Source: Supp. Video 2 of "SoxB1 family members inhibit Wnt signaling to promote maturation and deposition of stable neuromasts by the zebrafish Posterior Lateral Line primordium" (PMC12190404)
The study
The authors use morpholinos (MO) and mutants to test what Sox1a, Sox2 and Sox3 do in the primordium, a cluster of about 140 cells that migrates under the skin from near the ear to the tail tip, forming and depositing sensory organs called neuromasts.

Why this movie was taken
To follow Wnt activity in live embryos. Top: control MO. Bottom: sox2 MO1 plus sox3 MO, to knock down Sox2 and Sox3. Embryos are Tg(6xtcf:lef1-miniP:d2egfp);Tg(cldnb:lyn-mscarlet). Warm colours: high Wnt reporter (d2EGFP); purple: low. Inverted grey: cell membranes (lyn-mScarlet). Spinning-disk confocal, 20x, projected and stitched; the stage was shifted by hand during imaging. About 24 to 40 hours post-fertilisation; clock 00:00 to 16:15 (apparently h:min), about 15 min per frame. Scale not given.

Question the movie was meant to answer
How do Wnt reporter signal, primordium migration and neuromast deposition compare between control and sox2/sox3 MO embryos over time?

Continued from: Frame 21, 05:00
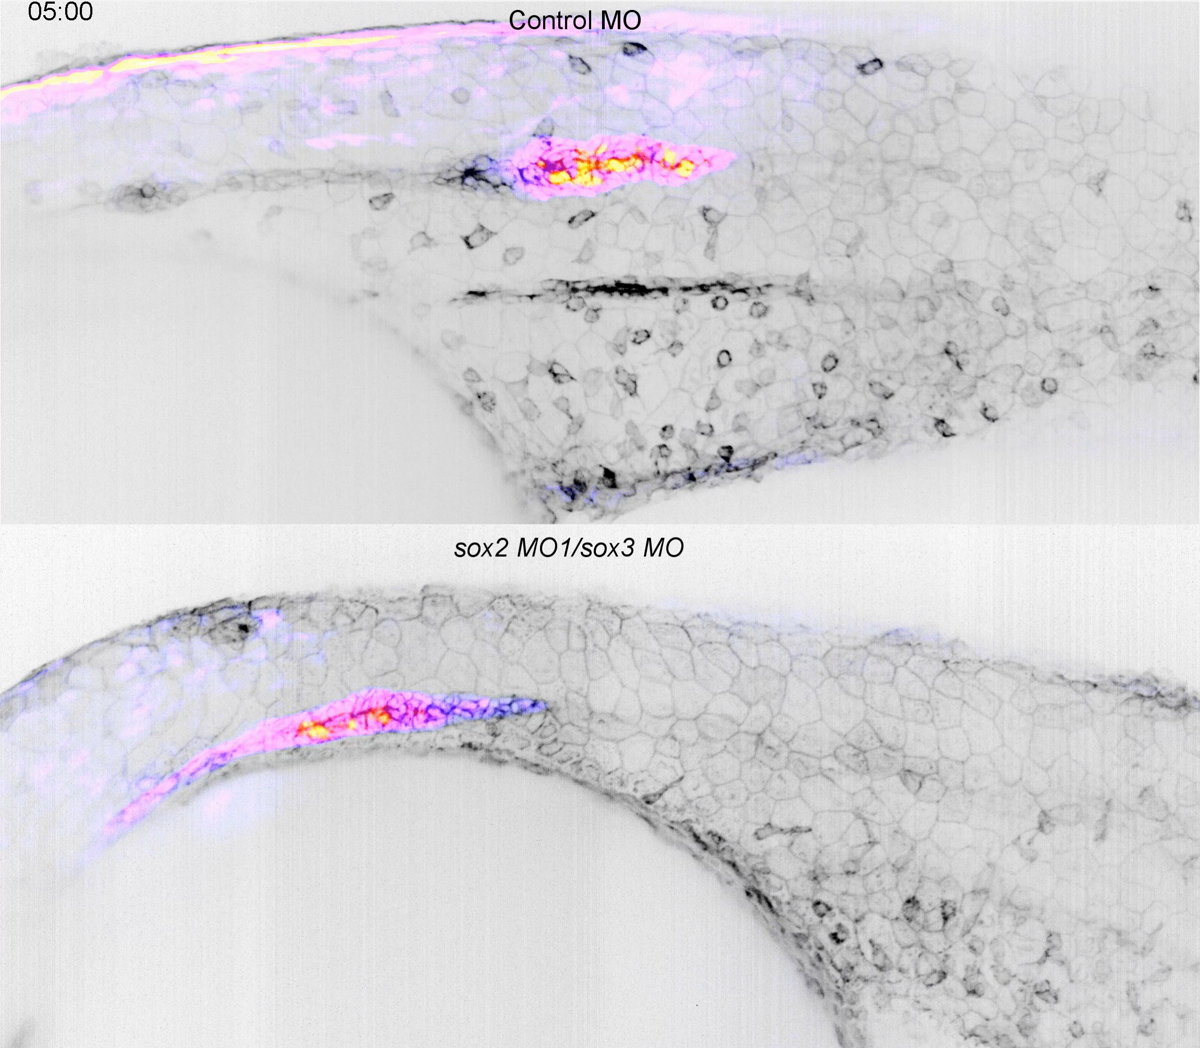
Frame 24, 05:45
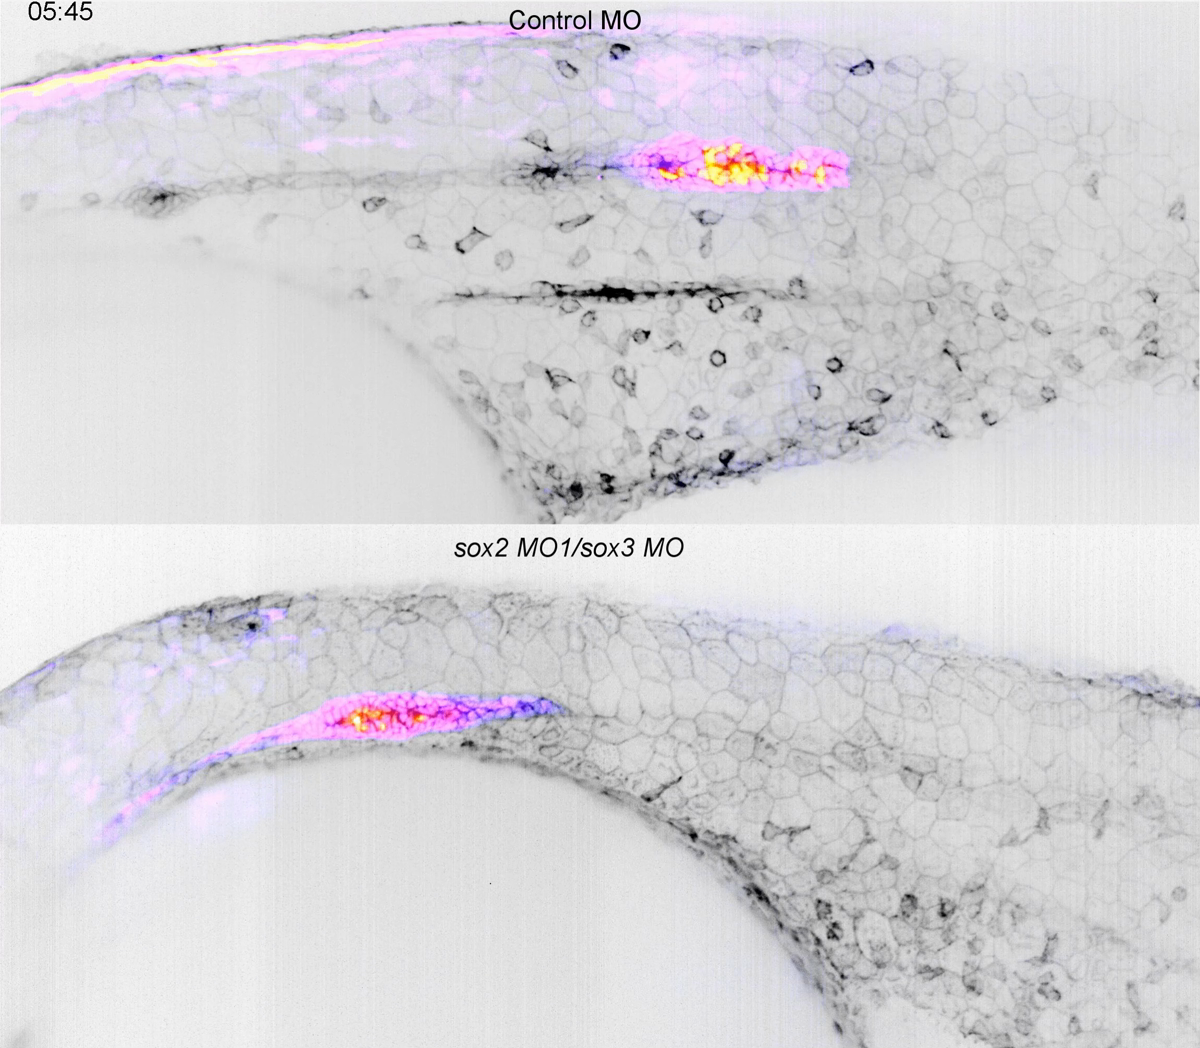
The control primordium is now releasing its second rosette. Measured against stationary skin cells, the rosette's membrane focus covers only about two-thirds of the tip's distance, falling from roughly four-fifths to little more than half over the interval. This confirms the lag suspected at 05:00. A thin neck opens between the reporter-free organ and the body, while the first rosette creeps at about one-sixth of the tip's speed, so it is nearly parked. Behind the persistent strong reporter, membranes converge around another dense spot, possibly the start of a third rosette.

The sox2/sox3 MO primordium keeps gathering toward its slow front. Its brightest cells advance at about one-third of the control tip's speed and the tip at about one-fifth, so the body becomes shorter and thicker. The trailing strand thins and loses reporter, probably because cells move forward, though Wnt decline could contribute. The leading cells remain reporter-poor. The authors' close-up still circles a tiny focus where the strand meets the body, but no compact organ is visible and none is left behind, so the strand should not be read as neuromast deposition.

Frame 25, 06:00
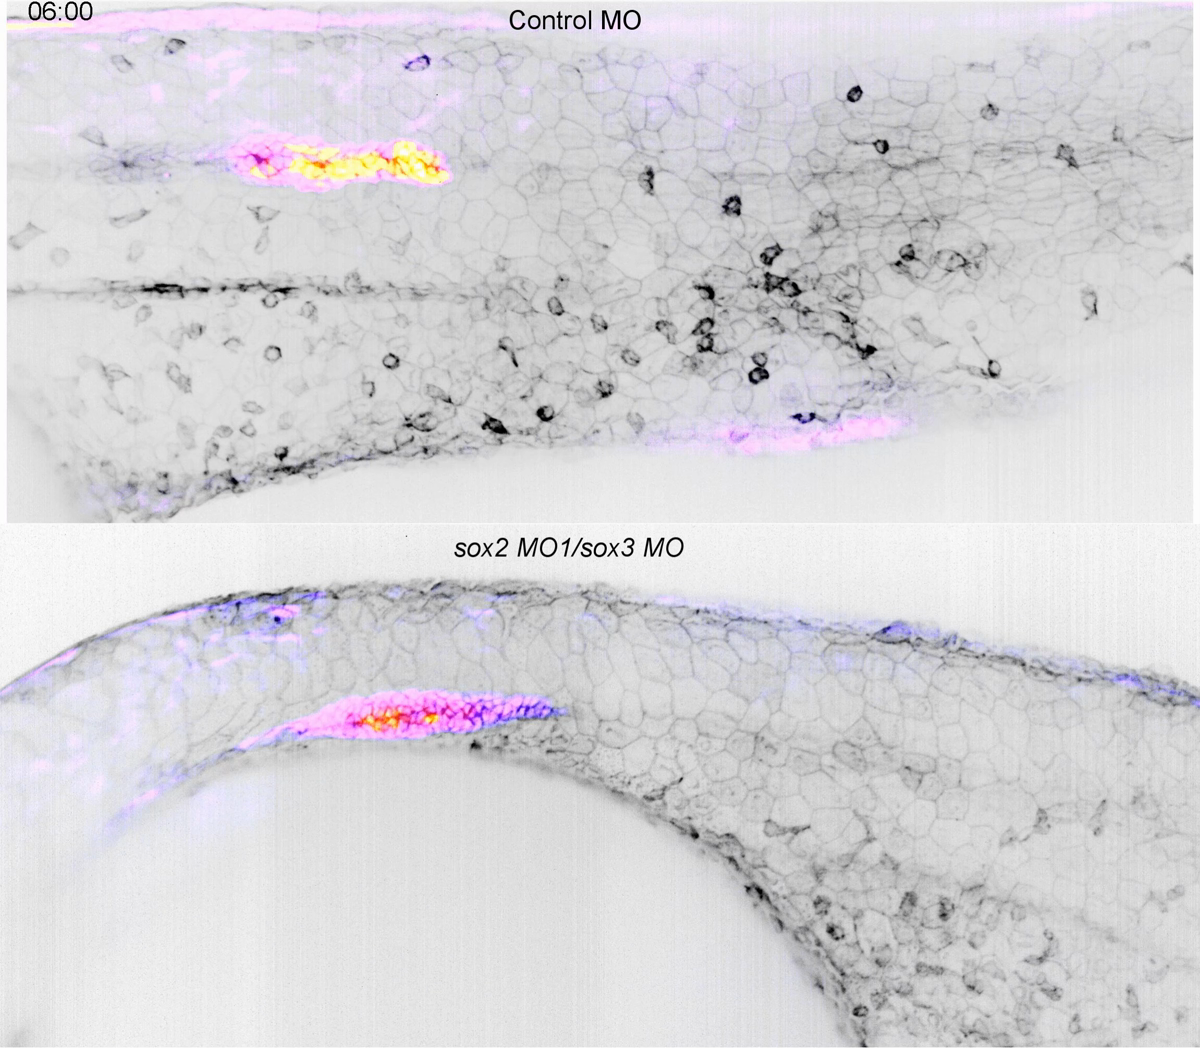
The control primordium keeps migrating while its second rosette falls further behind. Measured against the same skin cells across the large stage shift, the tip advances by about one-fifth of the body's length and the rosette only about half as far, extending the release seen at 05:45. The dense spot behind the Wnt-active zone keeps nearly the tip's pace, as expected for a third organ forming while still attached. Reporter now looks strongest up to the tip, but repositioning also blurred the second rosette, so a sudden Wnt rise is unlikely. The first rosette and the strand leading to it are out of view, and the ventral fin-fold signal has merely come into view.

In the sox2/sox3 MO primordium, the tip stalls while the brighter followers edge tailward, thickening the front and thinning the trailing strand, which supports the alternating advance proposed at 05:00. Peak reporter dips slightly, but within the range of a depth change. Leading cells remain reporter-poor, and the only hint of a rosette is the tiny focus the authors circle at the body's trailing end.

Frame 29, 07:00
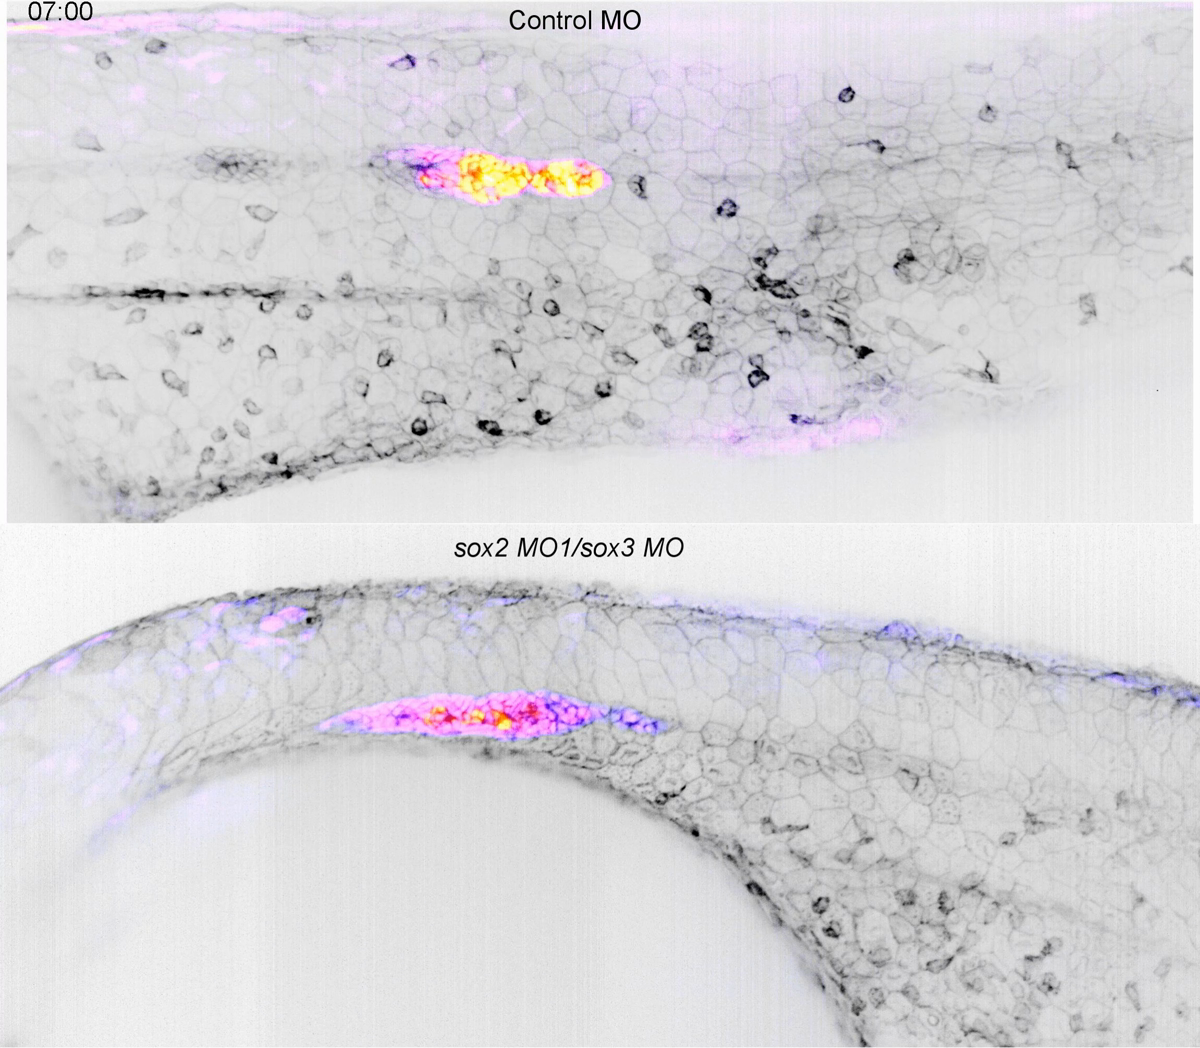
The control primordium keeps migrating steadily, and its third organ is now clear. Behind the Wnt-active zone, membranes converge on a dense focus surrounded by weakening reporter, supporting the rosette suspected at 05:45. This focus keeps the tip's pace, so the organ is still attached. The reporter-free second rosette creeps at about two-thirds of tip speed, widening its gap from the body; it is being released but is not yet parked. The repeating sequence of Wnt decline, rosette maturation and slowing fits a front progenitor zone that supplies successive organs.

The sox2/sox3 MO primordium makes its most coordinated advance so far. Its tip covers about two-thirds of the control's distance, faster in the first half hour, while the brighter body follows at about half the control's pace. The rear pulls forward too, and the strand behind it largely disappears, so strict alternation between tip and body no longer holds. The tiny rear focus in the authors' close-up is not marked after 06:15, and no organ stays behind at that place; an attempted rosette has probably come undone or been drawn into the body. The leading cells form a thin, reporter-poor point; migration is therefore recovering without the front-high Wnt pattern.

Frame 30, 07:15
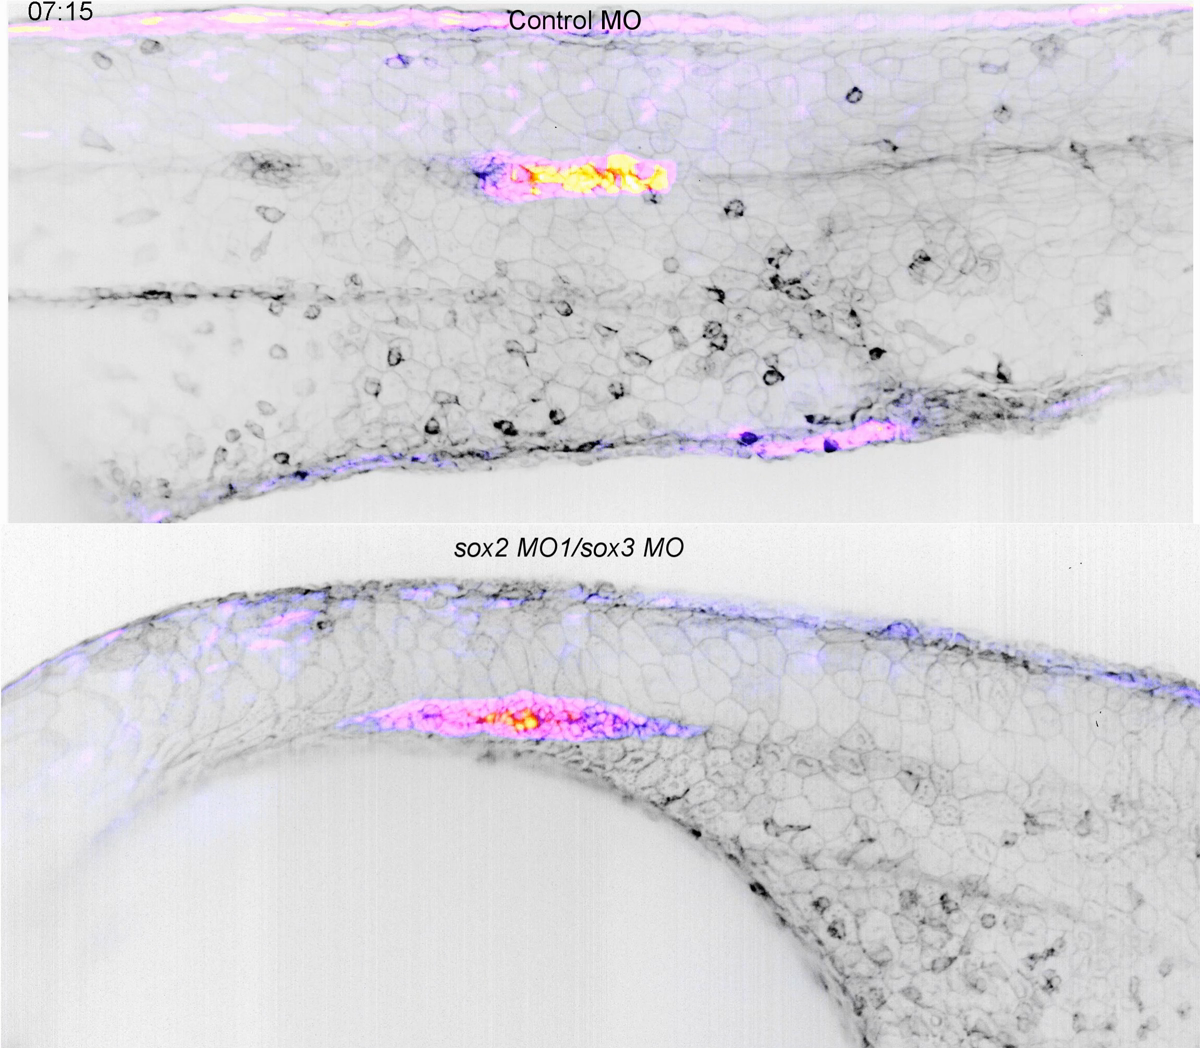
The control primordium is migrating briskly while leaving its second rosette behind. Measured against nearby skin cells, the tip advances by almost a quarter of the cluster's length and passes beneath the small round skin cell that lay just ahead of it. The second rosette, still reporter-free, covers only about one-third to two-fifths of that distance, roughly half its earlier relative speed, so it is close to parking. The third rosette's focus roughly keeps the tip's pace and remains attached. Strong reporter now looks continuous through the body, but the fin-fold and dorsal signals sharpened too, so a depth change is likelier than a Wnt surge.

The sox2/sox3 MO primordium sustains its recovery, its tip covering about three-quarters of the control's distance. The rear follows at about half that speed, so the cluster stretches slightly. The pinch behind its leading cells smooths into a continuous taper, probably because followers move into it. Peak reporter contracts toward the middle, the front stays reporter-poor and no rosette is visible, so better movement has not brought normal Wnt patterning.

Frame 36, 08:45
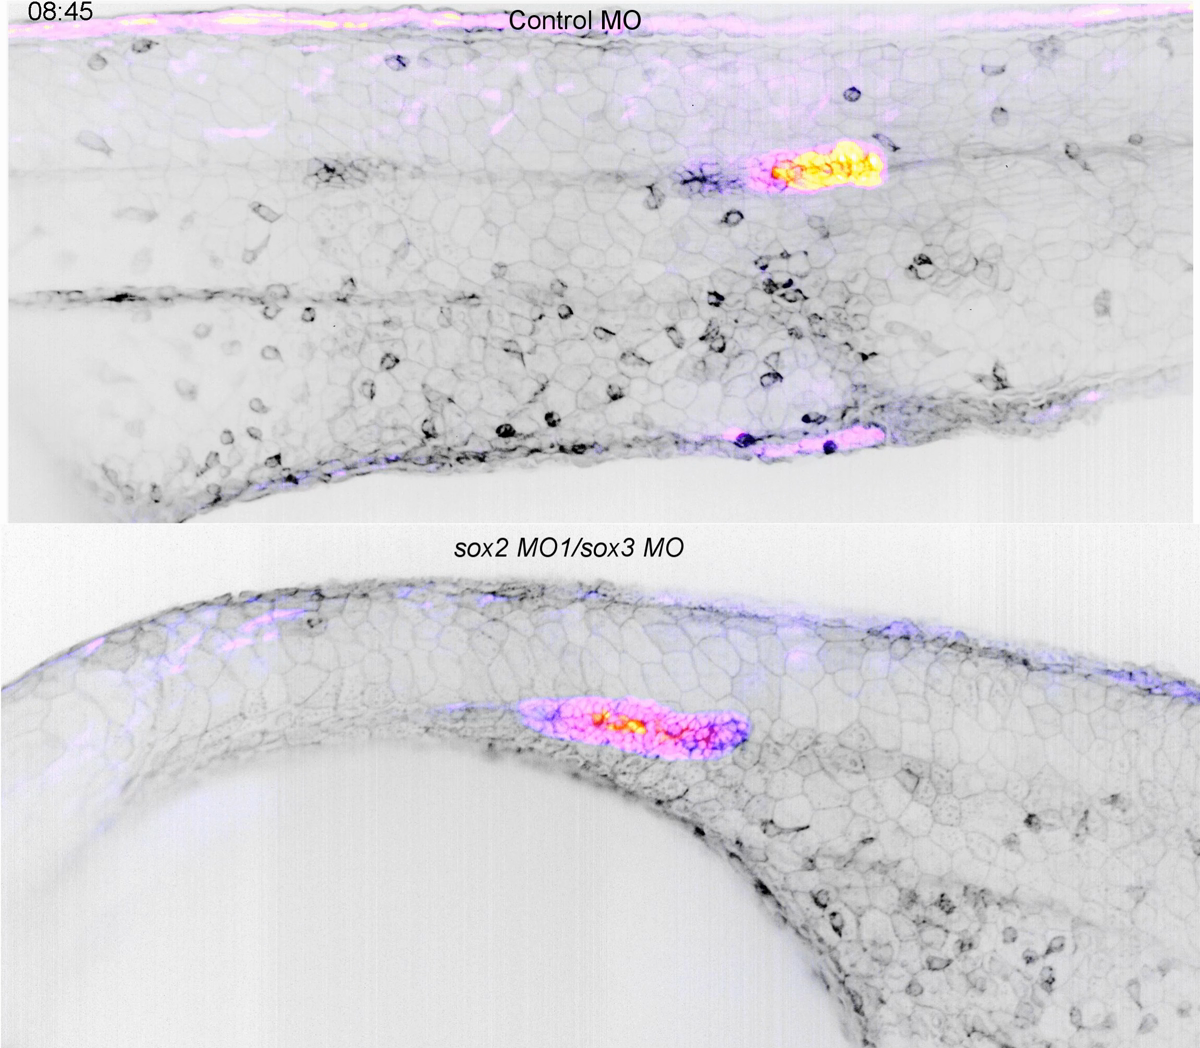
The control primordium is maturing its third organ while its Wnt-active cells bunch up at the front. The rosette's membranes have tightened to a compact star and its reporter has almost gone, so Wnt activity probably fell earlier. Strong reporter is now packed into a leading domain about one-third shorter, but the area it covers hardly changes, so the domain has become shorter and broader rather than losing Wnt-active cells. The cause is visible in the movement: the tip slows to about half its earlier speed after 08:15 while the third rosette keeps moving, so the cluster compresses and this organ is not yet being deposited. The second rosette still creeps at about one-third of the tip's average speed.

The sox2/sox3 MO tip stalls after about 07:45, so the sustained recovery I described at 07:15 did not last. Its brightest cells keep advancing at nearly half the control's pace and pile into the front, making the cluster short, thick and blunt, with a faint trailing strand. Moderate reporter now reaches nearer the front, probably carried by these cells, but the leading rim stays low. No rosette is clear.

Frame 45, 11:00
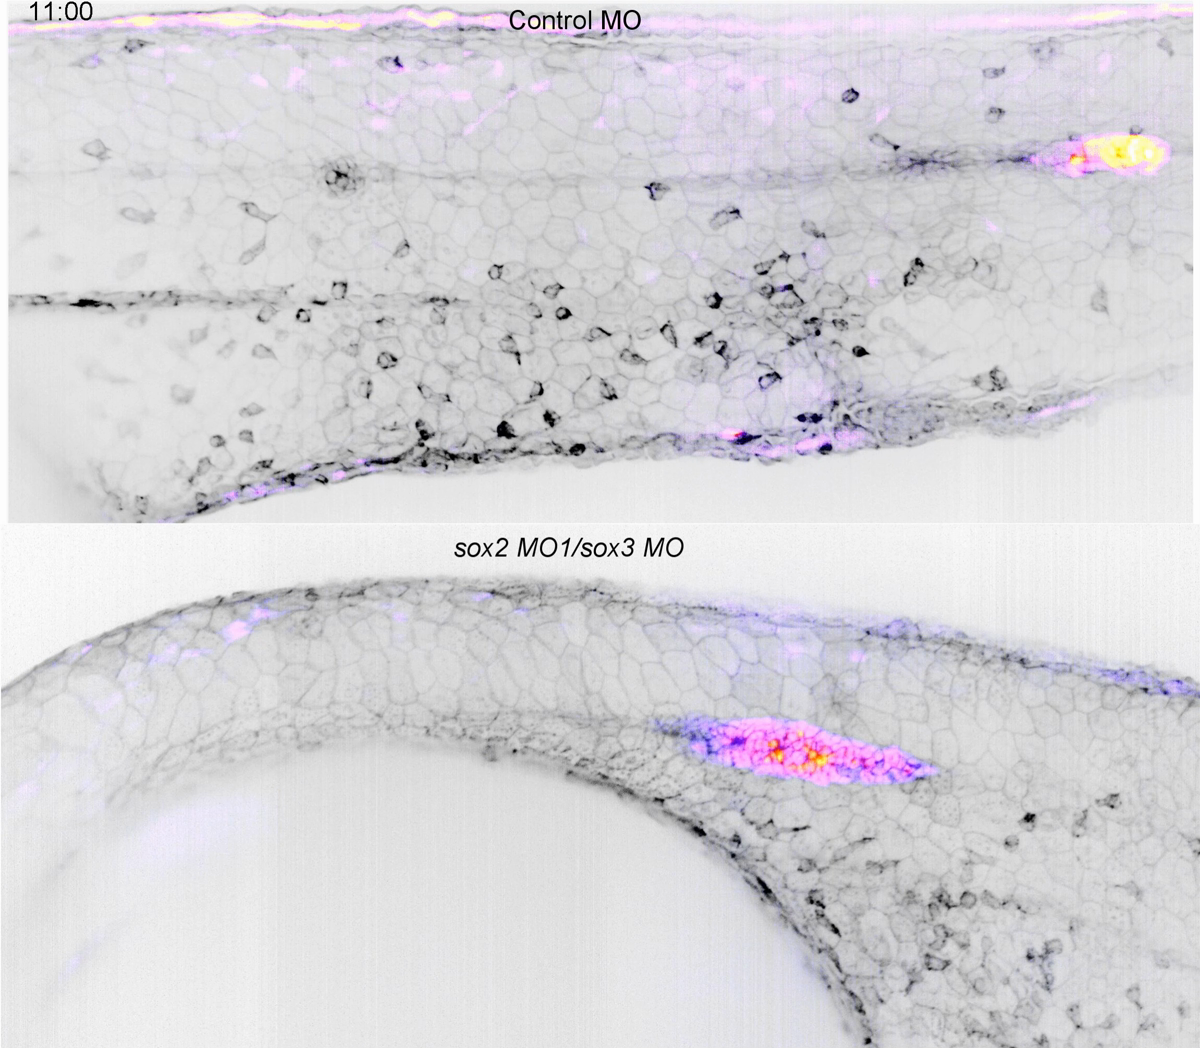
The control primordium resumes migrating after 09:00 and begins releasing its third organ. The rosette keeps pace with the tip until about 10:00, then covers only about two-fifths of its distance to 10:30. It then elongates and creeps on, linked by a thin neck, so it is probably still under tension and not parked. The second organ stopped at about 09:15 and has rounded up, as expected for a deposited neuromast; both lack Wnt reporter. By 10:30 a fourth membrane focus gathers just behind the strong-reporter zone, whose area falls by about two-fifths from 08:45 to 11:00. From other work, the Wnt domain shrinks as each new organ forms in its wake (PMC12190344), which fits this order.

The sox2/sox3 MO primordium makes its most cohesive advance. Its tip nearly matches control speed from 09:00 to 10:15, then slows; body and rear travel almost as far. Followers are therefore coupled to the front despite the abnormal pattern: reporter peaks centrally and remains low in the pointed tip. At the trailing end reporter is falling, and by 10:45 membranes there gather into two small foci, probably its first lasting rosettes.

